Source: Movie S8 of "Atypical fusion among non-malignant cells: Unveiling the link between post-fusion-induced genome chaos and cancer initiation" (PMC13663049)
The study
The authors co-culture two populations of non-transformed human breast epithelial cells (M13SV1), one with histone H2B-GFP and one with H2B-mCherry, select hybrid clones that arose by spontaneous cell fusion and carry both labels, and follow the fate of single cells over time and over passages.

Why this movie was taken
It is one of a set of time-lapse examples of individual hybrid cells. Single panel: phase contrast overlaid with the green and orange fluorescence channels; H2B labels chromatin, and overlap of the two labels looks yellow-green. A black arrow in the first frame points to one cell. The format matches the Incucyte recordings (20x objective, one image every 15 min, up to 72 h, begun 6-8 h after release from a double thymidine block), but the paper does not state these settings for this movie. The hybrid clone and passage are not given. No clock or scale bar is visible in the two frames seen.

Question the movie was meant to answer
What happens to the hybrid cell and its chromatin as it is followed over time?

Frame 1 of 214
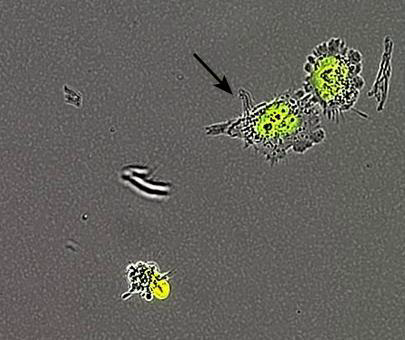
The hybrid breast epithelial cell carries chromatin from two fused M13SV1 parents, so its histones include both H2B-GFP and H2B-mCherry. Fusion initially pools two genomes and two sets of centrosomes in one cytoplasm. After the nuclei merge, usually at a shared mitosis, the cell must segregate a roughly doubled chromosome set. In other tetraploid cells, extra centrosomes can cause multipolar spindles, lagging chromosomes, failed cytokinesis, arrest or death. Because H2B stays bound to DNA, the labels will show whether this cell's chromatin condenses, divides, fragments or stays in interphase.

The arrowed cell is now in interphase: it is spread and attached, with narrow processes on one side and broad lamellipodia-like lobes on the other. Its one large nucleus has diffuse, decondensed chromatin carrying both labels, and the round H2B-poor gaps are probably nucleoli, which disassemble in mitosis. Label overlap shows that both parental histones share this nucleus, but says nothing about ploidy. The touching neighbour is also double-labelled and rimmed with rounded lobes, probably ruffles, though blebbing is possible. A distant, shrunken, knobbly cell holds a small, intensely labelled, compact nucleus, which suggests pyknosis and death, though one frame cannot exclude a rounded, poorly attached cell.

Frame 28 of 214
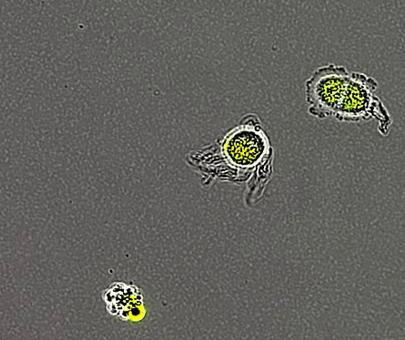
The arrowed hybrid has probably entered mitosis and stalled there, while its neighbour has moved on. Both cells rounded between frames 10 and 15, as mitotic cells do when they dismantle focal adhesions and stiffen their actomyosin cortex, and the arrowed cell left retraction fibres still tethered to the substrate. Their near-simultaneous entry would fit release from the thymidine block.

The neighbour furrowed into two by frame 23. By frame 28 it is flattening, with two chromatin masses inside what looks like one outline. Either the daughters are pressed together or the furrow has regressed, leaving a binucleate cell.

The arrowed cell stays round with no furrow for at least 13 frames, over 3 h if images are 15 min apart. Unattached kinetochores or a multipolar spindle probably keep its spindle checkpoint active, though no metaphase plate is resolvable. Its smooth, unblebbed surface argues against apoptosis so far. The distant shrunken cell never spreads, strengthening the case that it is dead.

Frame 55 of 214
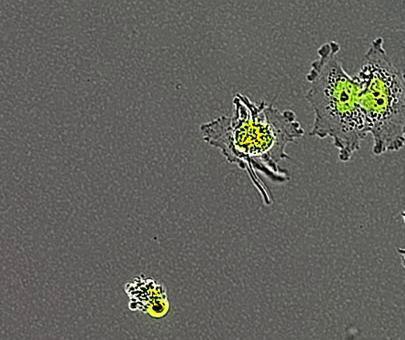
The arrowed hybrid tries to divide and fails. It stays round until frame 33, then at frame 34 its cortex pinches in more than one place, splitting the body into at least three lobes, with H2B-labelled chromatin in two and at the base of the third. The constrictions do not hold: by frame 36 one round body and a side lobe remain, and by frame 38 the lobe is drawn back in. One cell with one apparent chromatin mass then respreads from about frame 42. It was round for about 20 frames (5 h at 15 min per frame), against eight for its neighbour. Several simultaneous furrows suggest chromosome separation on a multipolar spindle, followed by furrow regression; in another breast epithelial line, MCF10A, tripolar mitosis can end in failed cytokinesis and polyploidy (PMC13325660). No poles are visible, so cortical contraction during mitotic slippage is not excluded. Either route would leave the whole replicated genome in one cell. Its new lamellae argue against death.

The neighbour's two nuclei have decondensed around H2B-poor nucleoli, as in G1. Lamellae now pull in opposite directions and the notches between the lobes deepen, which favours two daughters over furrow regression. H2B signal still appears continuous between the nuclei, so a chromatin bridge or simple overlap remains possible.

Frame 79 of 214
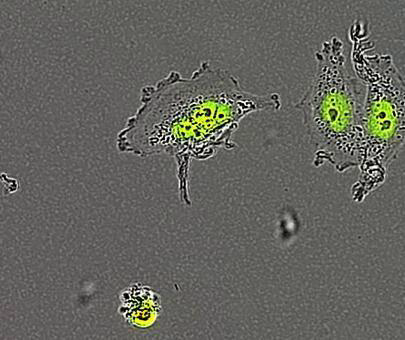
The arrowed hybrid has returned to interphase as one cell, and its chromatin has re-formed as an abnormal nucleus. As the cell flattened between frames 59 and 71, its H2B signal spread into an elongated, lobed array with several nucleolus-like gaps, where it had begun with a single broad nucleus. Chromosome groups drawn apart when the cell pinched into several lobes were probably enclosed in separate or partly joined envelopes. This fits a failed multipolar division better than simple slippage, in which one undivided chromosome mass would be expected to re-form its envelope, although scattered chromosomes can also give lobed nuclei. Touching lobes cannot be told from several nuclei.

The cell also migrates. It touched its neighbour around frames 57–67, then extended a broad lamella away and drew its contact into a thin process, which has since detached. Contact inhibition of locomotion could explain this.

The neighbour's nuclei separated by frame 59 with no visible H2B between them, which argues against a persistent chromatin bridge. Granular cytoplasm still looks continuous beside them, so complete abscission remains unproven.

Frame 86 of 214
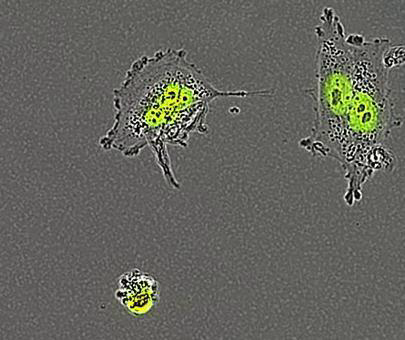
The arrowed hybrid is crawling away from its neighbour as a polarised interphase cell. Its ruffled lamella advances while the opposite tail stays anchored through frame 84, then collapses by frame 85 to a thin retraction fibre. This slow stretch and abrupt recoil probably reflects actomyosin tension building until rear adhesions fail. A second process stays attached, so adhesion turnover is uneven around the cell.

Its lobed H2B array keeps the same overall form and nucleolus-like gaps, with no condensation or fragmentation. The abnormal nucleus is therefore stable over this interval and compatible with motility, though that says nothing about whether the cell will cycle again.

The neighbour's two nuclei draw together until they touch, and the cleft between its upper lobes disappears from the shared outline. A cell edge still ran between the nuclei around frame 82, and each keeps its own field of granules, so two daughters sliding over one another fit best. A binucleate cell, in which microtubules and dynein would draw the nuclei together, remains possible because the edge is lost where they overlap.

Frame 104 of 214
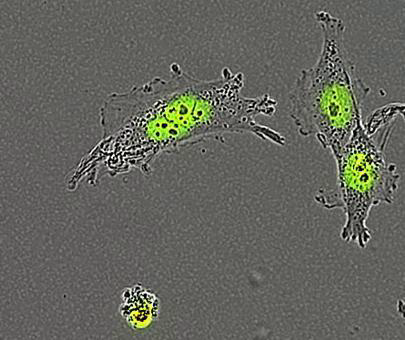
The neighbour looks like two daughters rather than one binucleate cell. Its nuclei part from about frame 95, and by frame 104 the cytoplasm between them has narrowed to a waist with cell edges crossing it. Opposed lamellae are probably pulling apart overlapping sisters, although a thin cytoplasmic link could persist. The lower daughter's brighter H2B fits its narrowing and thickening.

The arrowed hybrid stops crawling away and stretches along two opposing fronts. From frame 89 it builds forked protrusions back toward the neighbour, while its other attached process swings round to the opposite end. Weakened repulsion after losing contact could explain this.

Its lobed nucleus broadens as the cell flattens, and a dark cleft separates the end lobe, supporting either a deep envelope fold or a separate nucleus. H2B-mCherry falls relative to H2B-GFP by nearly a fifth since frame 90, while its nuclear area grows by about a third, so flattening and display scaling could contribute and this does not show chromosome loss. The chromatin remains decondensed.

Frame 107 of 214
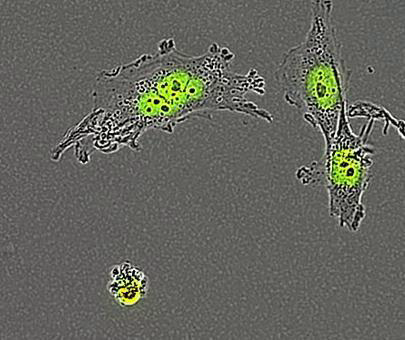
The neighbour's daughters keep moving apart, with the lower one doing most of the travelling. Corrected against the dead cell for stage drift, its nucleus moves away from its sister faster than its far edge advances, so the nucleus is probably being pulled or squeezed forward as the cell body follows an already anchored front. That front changes from finger-like processes to a broader lamella. Behind it, the cytoplasm draws out into a thin tail with a sharp edge running alongside the sister's nucleus. This strengthens the case for two overlapping cells, though a remaining midbody link is still possible.

The arrowed hybrid hardly migrates. It ruffles along its broad lamella while its opposing processes hold, so competing adhesions probably cancel traction. The cleft beside its end lobe persists, and a second is now traceable between the other two lobes. Both keep their place among the nucleolus-like gaps, suggesting stable nuclear boundaries or deep folds. The chromatin stays decondensed, with no sign of renewed mitosis.

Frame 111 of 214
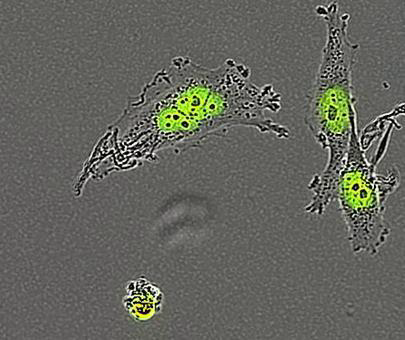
The arrowed hybrid is shifting its weight toward the neighbour. Corrected against the dead cell for drift, its nucleus moves slightly that way, while the lamella on the opposite side withdraws over frames 108–111 and gathers into a narrow, folded tail. The forked front barely advances. The front is therefore probably holding while actomyosin contraction draws in the rear, so the earlier stalemate may be resolving into a new polarity. The lobes and both clefts travel as a unit, consistent with physical linkage, whether by one folded envelope or by the cytoskeleton around separate nuclei. The chromatin stays decondensed.

The neighbour's daughters have stopped separating: both nuclei now move the same way, about equally. The upper daughter loses its side lamella and narrows, and its cytoplasm now appears to run past its sister's flank into the ruffling side protrusion. That protrusion, which seemed to belong to the lower daughter, probably belongs to the upper one. Independent fronts favour two overlapping cells, but do not prove abscission.

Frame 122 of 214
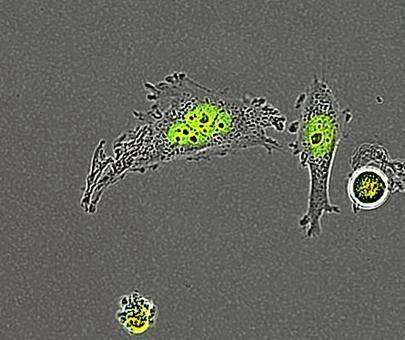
The neighbour's lower daughter has probably entered mitosis, while the arrowed hybrid remains in interphase. The daughter narrows by frame 115, shows retraction fibres at 117 and is round by 118. Its H2B, now strongest for mCherry, gathers into a central, speckled mass without nucleolar gaps, suggesting condensed chromosomes; the smooth surface argues against apoptotic blebbing. It last divided about 95 frames ago, roughly 24 h if images are 15 min apart, a plausible cell cycle. Clear substrate now separates the sisters, so abscission is very likely complete. The upper sister keeps decondensed chromatin, so the pair are out of step.

The hybrid's lobed nucleus and clefts persist without condensation, suggesting a longer cycle or an arrest. The folded sheet lying between it and the upper sister at frames 116–118 is probably stray material snagged on the sister: it appears within one frame, attached only to her, swings down across the hybrid and is gone by 119, so it does not show contact between the two cells. The sister then gives up her long upper process by frame 122, and the hybrid's own front again nearly touches her.

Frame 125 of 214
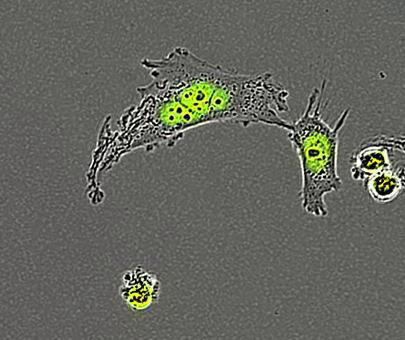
The neighbour's lower daughter divides, confirming the mitosis I inferred. It is still one round cell at frame 124, and by frame 125 two rounded daughters lie pressed together, each with its own H2B mass. Chromosome separation and furrowing therefore took about one frame interval, as expected once the spindle checkpoint is satisfied. It had been round for about seven frames, against about 20 for the arrowed hybrid, so this related double-labelled cell completes the step the hybrid failed. Equal segregation and abscission cannot yet be judged.

The hybrid touches the upper sister through a thin process by frame 123, which thickens by 125 along a taut, arched edge, probably under actomyosin tension. The sister withdraws its upper end, leaving retraction fibres, while its nucleus moves toward its nearly stationary lower end. This probably reflects rear contraction, perhaps with contact repulsion.

The hybrid's chromatin stays decondensed, and its two clefts now look like sharp boundaries dividing three nucleolus-bearing compartments, which favours closely packed separate nuclei, though deep folds remain possible.

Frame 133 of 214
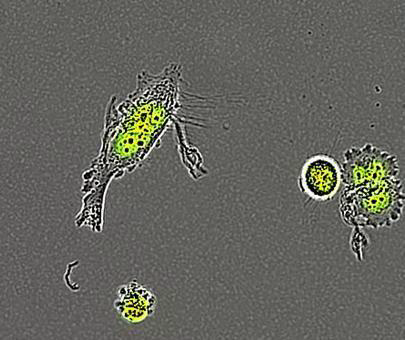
The neighbour's upper sister now enters mitosis, about 15 frames after the lower sister rounded. It withdraws its processes, becomes spindle-shaped by frame 132 with its nucleolar gap still visible, and is round by 133, with centrally gathered, speckled H2B. The preceding retraction was therefore probably partly premitotic, rather than only contact repulsion. The lower sister's daughters have spread by frame 128 and regained nucleolus-bearing chromatin, as in G1, although one nucleus looks lobed and abscission remains unresolved.

The hybrid loses contact by frame 128, then its front narrows and collapses between 130 and 132, leaving retraction fibres. Actomyosin contraction probably outpaced adhesion as traction shifted to the opposite end, which broadens by 133. Its nuclear array narrows and turns along the new cell axis, but keeps its nucleoli, so this is not yet mitotic rounding. Relative H2B-mCherry signal rises as the cell thickens, supporting the view that its earlier weakening was not chromosome loss.

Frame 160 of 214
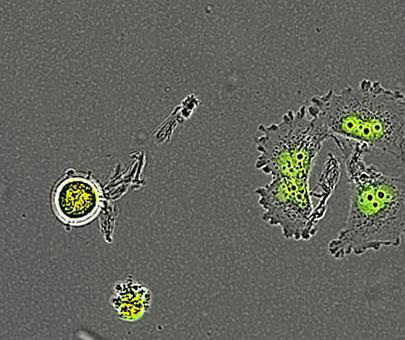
The arrowed hybrid enters mitosis again, so its failed division and abnormal nucleus did not arrest it permanently. It first contracts from a spindle shape and spreads a fan-like lamella by frame 147, its chromatin crowded at the thick rear. It then gives up that lamella and is round with retraction fibres by frame 155. By 160 its H2B is a speckled central mass without nucleolar gaps, which suggests condensed chromosomes, and its mostly smooth surface argues against apoptosis. Roughly 115 frames separate the two mitoses, about 29 h if images are 15 min apart. It rounds up larger than the upper sister did, consistent with the unsegregated genome. Whether extra centrosomes make the spindle multipolar is not resolvable. An old process snaps, leaving a fragment on the substrate.

The upper sister divides between frames 137 and 142, and its daughters re-form nucleolus-bearing nuclei, though their outlines stay joined. The lower sister's daughters crawl apart by 160, linked by at most a thin strand, so their abscission is probably complete or nearly so.

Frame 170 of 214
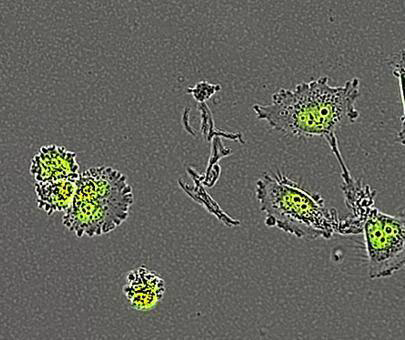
The arrowed hybrid leaves its second mitosis by splitting into more than two parts, so it probably used a multipolar spindle. It is still round at frame 163, nine frames after rounding up and so less than half the length of its first mitosis. At 164 its cortex contracts in several directions at once, and by 166 it has become two small rounded bodies joined to a larger one that is already spreading. At frame 170 all three bodies contain H2B, and the larger one seems to hold two masses, so there may be four chromatin groups but only two furrows. Extra centrosomes, kept after the first failed division, could explain several poles and furrows. In other tetraploid cells, multipolar division distributes chromosomes at random (PMC3208627), but ploidy cannot be read here. Renewed spreading argues against apoptosis, at least for the larger body. The bodies still touch, so furrow regression could merge them again.

The upper sister's daughters now complete their separation. Their nuclei part by frame 165, and the cytoplasm between them thins to strands by 167–168 and breaks by 170. One daughter keeps a taut process reaching toward a lower-sister daughter, whose own sister has lost contact and crawled away.

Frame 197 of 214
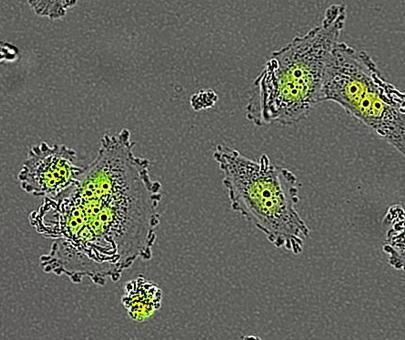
The hybrid's three-way split partly reverses, leaving one large multinucleate cell and one small daughter. The lower of its two small bodies loses its boundary with the larger body between frames 175 and 179, and by 183 a single ruffled margin encloses three H2B masses. One furrow therefore probably regressed, perhaps because no stable midbody formed there, although tight overlap is still possible.

The nuclei re-form around nucleoli, as in G1, and by 197 they are packed into one lobed cluster, probably gathered by microtubule motors. The large cell spreads widely, so retaining several nuclei has not prevented its recovery. The folded strands on it are debris rather than its own membrane: they lie off the cell at frame 190 and adhere to it from 191.

The other small body keeps its own outline, flattens by 197 and carries a compact, nucleolus-bearing nucleus. It has probably inherited only part of the genome, but its ploidy is unknown and slight contact leaves abscission unproven.

The neighbour's descendants stay in interphase, making and breaking contacts as they migrate. One of them drops out of view around frames 178–181, so the cell that then comes back in at that edge, richer in H2B-mCherry, is only probably the same one.

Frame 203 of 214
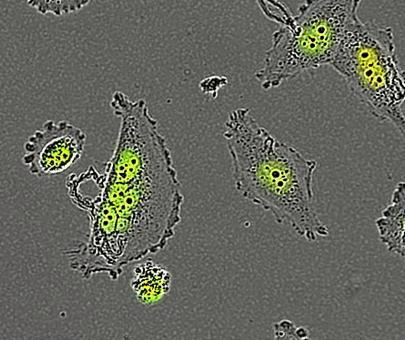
The large multinucleate product of the hybrid now polarises and crawls away from the small daughter. Relative to the dead cell, its lamella advances while its opposite edge straightens and moves in faster, probably under actomyosin tension. One end narrows into a tail and leaves retraction fibres by frames 202–203, as rear adhesions release. Its nuclei line up along the tense rear edge, a common position in migrating cells.

Their boundaries are clearer, and I now count four or five compartments rather than three. The smallest is dimmer and has one nucleolus-like gap, so it may be a micronucleus from chromosomes left outside the main masses, although lobes of one nucleus remain possible.

The small daughter stays tethered by a thin strand from frame 198, which fades at 202 and is gone by 203. Abscission is therefore probably complete, whether the strand was a midbody remnant or a retraction fibre. It stays alive but poorly spread, with a thickened centre.

The neighbour's descendants remain in interphase.

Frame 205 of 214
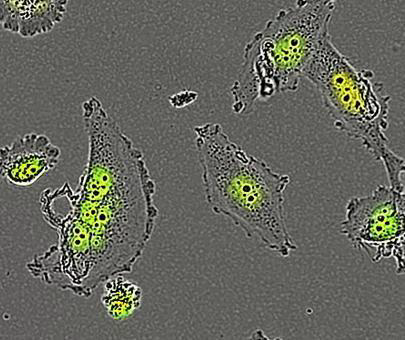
The small daughter of the multipolar division now polarises, so it has kept the machinery to organise a front and rear. Its lamella becomes concentrated on one side, while its nucleus lies against a smooth, thick opposite margin. The nucleus barely moves relative to the dead cell, so this is reorganisation rather than sustained migration. Its H2B shows no collapse or fragmentation, but this brief survival says nothing about long-term viability or ploidy.

The large multinucleate cell shifts only slightly toward its broad lamella. Its upper end gives up a side lobe and tapers, while the lower end, which I had read as a releasing tail, spreads a ruffled sheet over the site of its retraction fibres. Actin assembly there has probably resumed, so its polarity is not yet settled. The nucleolus-bearing compartments keep their arrangement, with no renewed condensation; the smallest remains a possible micronucleus.

The neighbour's descendants stay in interphase, and one broadens its side lamella.

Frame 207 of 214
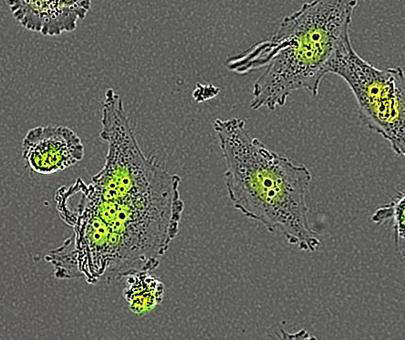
The large multinucleate product reshapes further, its upper end tapering into a narrow process. The upper flank turns from convex to concave and leaves retraction fibres, while the opposite lamella gains a little ground against the dead cell. The end could be a retracting tail or the cell drawing itself out between adhesions. The lower sheet, which I took as renewed protrusion, broadens at frame 206 and then shrinks into fingers by 207, so it was transient. As the upper end narrows, its nuclear array shortens: the upper compartment moves toward the others, probably pushed by cortical tension or pulled by the cytoskeleton. Chromatin stays decondensed around nucleoli. A faint H2B-labelled spot beside the central compartments recurs in all frames and could be another micronucleus, though it is barely above background.

The small daughter now begins to translocate: its nucleus and smooth rear advance toward its fan-like lamella faster than the front does, suggesting rear contraction.

A folded strand on one neighbour descendant swings freely around its attachment, which fits adhering debris, as on the large cell, rather than living protrusion.

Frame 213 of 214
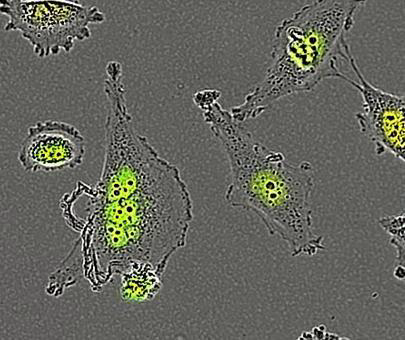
The large multinucleate product is elongating rather than simply crawling: its broad lamella advances while its upper end lengthens and thins. Its lower sheet withdraws to a thin tethered process, leaving an arched edge that suggests contractile tension. The dead cell shifts toward this edge relative to substrate debris, probably dragged by contact, so it is no longer a reliable drift reference.

As the cell reshapes, its lower chromatin compartments swing inward and the slanted nuclear array straightens along the long axis. Their boundaries and nucleoli persist, favouring separate nuclei held together by the cytoskeleton.

The small daughter loses its one-sided polarity: by frames 212–213 ruffles surround a thick, central nucleus, so its translocation was brief. Both hybrid products remain alive in interphase about 45 frames after division, with unknown ploidy and proliferative fate.

The neighbour's descendants stretch one contact into thin strands.

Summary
A hybrid cell must segregate two parents' chromosomes with one spindle, and H2B-GFP and H2B-mCherry report how that chromatin fares. Times assume 15 min per frame. The arrowed hybrid rounded up between frames 10 and 15 (about 2–4 h) and stayed round until frame 33 (8 h). At frame 34 it pinched into at least three lobes, but the furrows regressed by frame 38 and it respread undivided from about frame 42 (10 h). Its chromatin re-formed as a lobed or multinucleate array, and it migrated for about a day. It was round again by frame 155 (38 h) and split three ways at frames 164–166 (41 h), probably on a multipolar spindle. One small body apparently re-merged by frame 183 (45 h), leaving a large multinucleate cell and a small mononucleate daughter. Both were alive at frame 213 (53 h). The double-labelled neighbour divided in two at frame 22, and its daughters divided at frames 125 and 139.

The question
The hybrid fails one division, survives with abnormal nuclei, enters mitosis again and divides unequally into a large multinucleate cell and a small mononucleate one. The movie answers clearly for overall fate: furrowing that regresses (frames 34–38), lobed chromatin (71–125), second rounding (155–163), three-way splitting (164–170), partial re-merging (175–183) and two surviving products (197–213). It answers only partly for chromatin. Compartments and nucleoli are visible, but spindle poles, chromosome numbers, micronuclei and complete abscission are not. Failed multipolar cytokinesis explains the first mitosis better than slippage, but is not proven. Whether either product can proliferate is unknown. One cell cannot show how common this fate is.

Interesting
1. The hybrid re-enters mitosis about 115 frames after failing to divide, and both times it contracts in several places. M13SV1 cells were immortalised with SV40 large T, which inactivates p53 and Rb (PMC2989327). In other tetraploid cells, p53 abnormality hardly changed mitotic entry but raised multipolar division, probably through poorer centrosome clustering (PMC3208627), so large T may explain the splitting better than the re-entry. I am confident of re-entry, not of its cause. Test with a FUCCI reporter, p53/p21 staining and labelled centrosomes.

2. In the second mitosis one apparent furrow regresses while another holds, so a single division may yield both a polyploid cell and a smaller-genome cell. In MCF10A breast cells, tripolar mitosis also gives either polyploid or chromosomally variable progeny, the former through failed cytokinesis (PMC13325660). Confidence is moderate, because tight overlap could mimic merging. Test with labelled membrane and midbodies, then single-cell sequencing of both products.

3. One probable neighbour descendant grows steadily richer in H2B-mCherry relative to H2B-GFP: its overlay ratio rises from about 0.8 at frame 182 to nearly 1 by frame 213, while the other neighbour descendants' nuclei mostly stay near 0.6–0.75. A gradual drift within interphase fits changing expression or turnover better than chromosome loss at division. The cell left the field for some frames, so its identity is inferred, and the overlay is display-scaled, so confidence is low. Test with quantitative ratio imaging, then FISH for the insertion sites.

